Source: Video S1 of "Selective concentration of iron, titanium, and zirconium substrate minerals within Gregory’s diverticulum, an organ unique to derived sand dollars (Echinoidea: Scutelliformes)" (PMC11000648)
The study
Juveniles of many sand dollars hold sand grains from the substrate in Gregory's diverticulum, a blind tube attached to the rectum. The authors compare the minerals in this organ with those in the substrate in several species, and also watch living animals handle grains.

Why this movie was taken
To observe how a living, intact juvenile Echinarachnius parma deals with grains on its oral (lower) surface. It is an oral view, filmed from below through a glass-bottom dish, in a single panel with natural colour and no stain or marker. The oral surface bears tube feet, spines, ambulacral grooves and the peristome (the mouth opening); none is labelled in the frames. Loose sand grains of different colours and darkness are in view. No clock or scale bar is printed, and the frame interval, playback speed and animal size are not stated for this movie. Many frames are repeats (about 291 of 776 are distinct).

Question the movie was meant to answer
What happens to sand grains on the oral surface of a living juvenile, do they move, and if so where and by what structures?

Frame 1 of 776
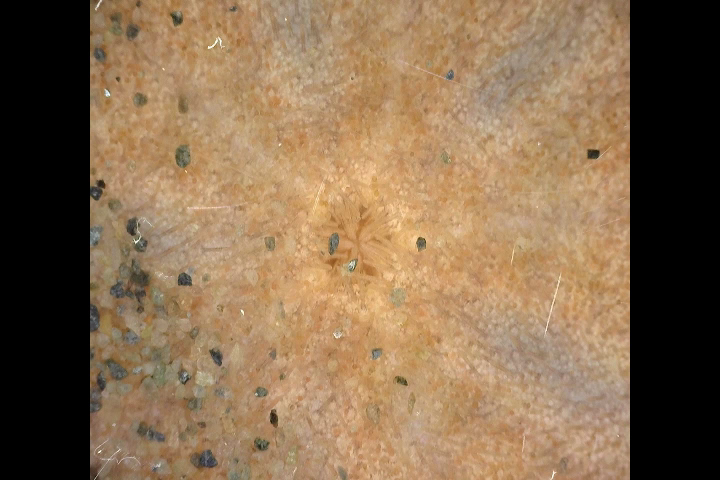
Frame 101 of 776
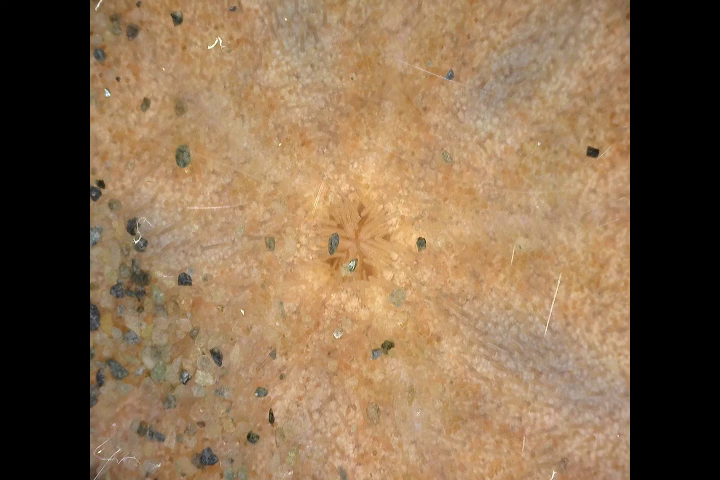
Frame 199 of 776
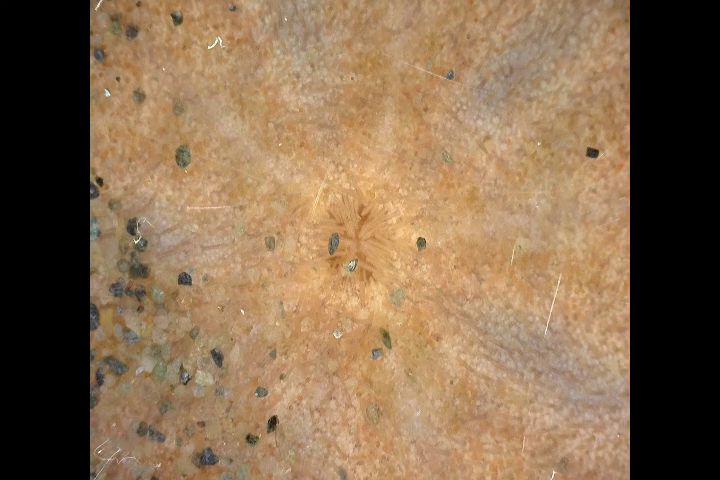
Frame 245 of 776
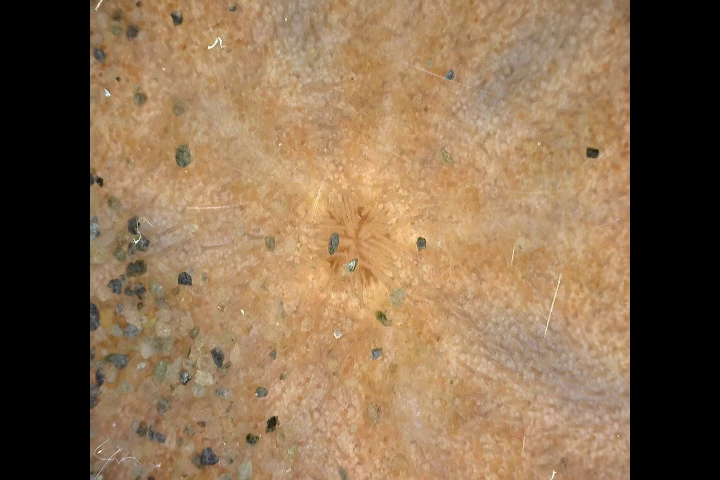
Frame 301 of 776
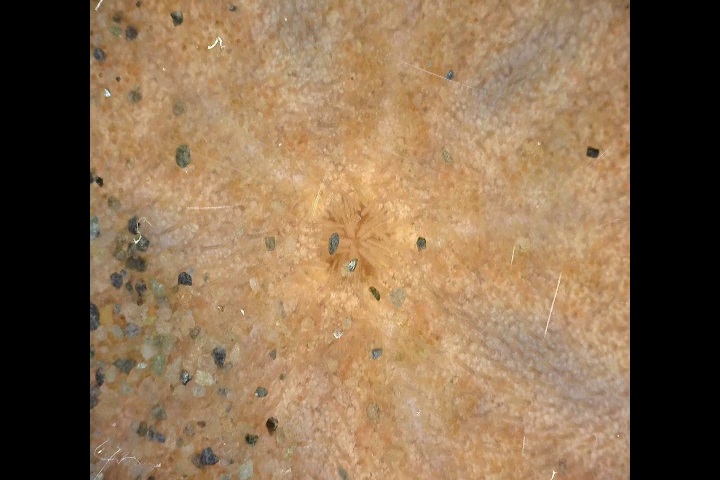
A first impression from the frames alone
The inward lane seems to lie midway between two radiating spine fields, as a food groove would. Seen: four feathery bands are visible around the peristome, spaced as if they were members of a fivefold set. The fifth would fall under the sandy, spiny area below and beside the crowd. Both delivered grains run inward between two such positions, not along a band. The mottled grain that later inches mouthward from the crowd's inner edge also lies roughly between bands, while the two dark grains that fail to progress inward lie close to the expected fifth band. Known: clypeasteroid oral surfaces divide into locomotory spine fields and ambulacral tracts carrying food grooves. Inference: the bands may be locomotory spine fields and the lane an ambulacral food tract, so a grain's fate would depend on the sector where it lies. The notes suggested a groove but did not use this geometry. Angles were judged by eye and few grains moved far.

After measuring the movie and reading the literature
Two grains reach mouth between spine bands
On the underside of one young sand dollar, the two sand grains seen reaching the mouth both moved straight in midway between two darker radiating bands, which is where a food groove, the route the authors themselves name, would be expected.

The decisive test, laying grain tracks over this animal's plates or food grooves, cannot be run, and the runnable test of whether a grain's fate depends on its sector was not significant (3 of 4 on-axis grains moved far inward, 0 of 3 off-axis; p=0.114). What stands is narrower.

A sand dollar is fed by five grooves, one along each ambulacrum (established; restated for Scaphechinus). Here, four blue-grey bands radiate from the mouth at about 46, 104, 180 and 330 degrees. With grains and the sandy sector excluded, their colour has a fivefold component at 110-235 px (p=0.021 and 0.002). The fifth band is extrapolated to about 250-255 degrees. Brightness does not show the pattern at those radii, and the nearer cues, including the dark pockets in the spine ring, agree in phase without being significant alone. Texture-normalised motion agrees; raw motion does not.

Both grains that reached the mouth (2 of 2) kept to one inter-band axis, 288 degrees: A at 287-290 degrees from 147 to 48 px, B at 287-293 degrees from 170 to 41 px with a long stall. The mottled grain crept from 148 to 105 px near the next axis. Of the two dark grains near the presumed fifth band, one moved outward and the other about 10 px inward. A grain at 144-147 degrees, on an axis, oscillated and gained only about 12 px. Body drift was 4-5 px.

In the peristome movie s007, 4 of 5 grains approached near an axis (p 0.008-0.031 depending on the mouth centre; 3 of 5 for one centre) and one did not. s008 cannot test paths.

That the lane is an ambulacral food groove is the best reading (about 0.75), but it is inferred. 'Locomotory spine fields' is untested. The band colour could instead be Gregory's diverticulum seen through the test: E. parma's lobes are unequal in size, although there are about 10-12 of them. The two stalled grains could equally reflect grain properties.

The source paper says of this video that grains are transported to the ambulacral grooves and then into the peristome. What is added is the bearing of a few grains relative to the bands, an expected geometry, so interest is low. Matched grains placed on and off axes, followed by micro-CT of the same animal, would decide positional sorting.

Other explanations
1. The band COLOUR is Gregory's diverticulum showing through the translucent juvenile (about 0.25). For: supplement s004 panel B shows E. parma lobes of unequal size, some large ones spaced very roughly as if one per sector by eye, and bands fade towards the mouth as the lobes do. Against: about 10-12 lobes in all, while the bands show spine texture. If true it removes 'spine fields' but not the groove reading.
2. Lane on an interambulacrum (about 0.12). For: plates unseen; lantern jaws are fivefold too. Against: the lane ends at a gap in the peristomial spine ring, and the authors name ambulacral grooves.
3. Lane merely where two free grains happened to lie, or flow (about 0.12). For: 2 grains, one sector, almost no free grains on the right. Against: drift only 4-5 px; both keep the same bearing hundreds of frames apart.
4. Grain size, density or snagging explains the stalled grains: not excluded, at least as likely as a sector effect. The auto-tracked correlation (rho -0.36, p=0.04, n=32) is confounded: 26 of 32 lie in one sector, and radius correlates equally (rho -0.44). Several auto-tracked grains near the 180-deg band also moved 7-9 px inward, against a strict band effect.

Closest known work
PMC11000648 (source; opened) is the nearest: same animal and film, same route by ambulacral grooves; no angles. PMC13564506 (opened, passages): Scaphechinus mirabilis, grooves converge into five main food grooves reaching the mouth, food moved by oral spines and tube feet; different species, no grain tracking; it cites Telford, Mooi & Ellers 1985 (Mellita) and Timko 1976 (Dendraster), neither opened. PMC2842294 (opened, passages): Clypeaster juveniles handle particles with podia and lack differentiated grooves. PMC10290142 (opened): nothing relevant found. Left as new: only the measured bearings of a few grains relative to the bands.

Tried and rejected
Automatic blob tracking missed A and B and mostly followed the left crowd. Centroid tracks of the mottled grain and dark grain 2 jumped to neighbours and were discarded. Inward speed against offset from axis: confounded. Raw motion without texture normalisation: no clear fivefold signal. Brightness at outer radii: no fivefold signal. Fisher test of sector and fate: p=0.114. Fig 1A lobes could not be measured numerically (file not in the sandbox).

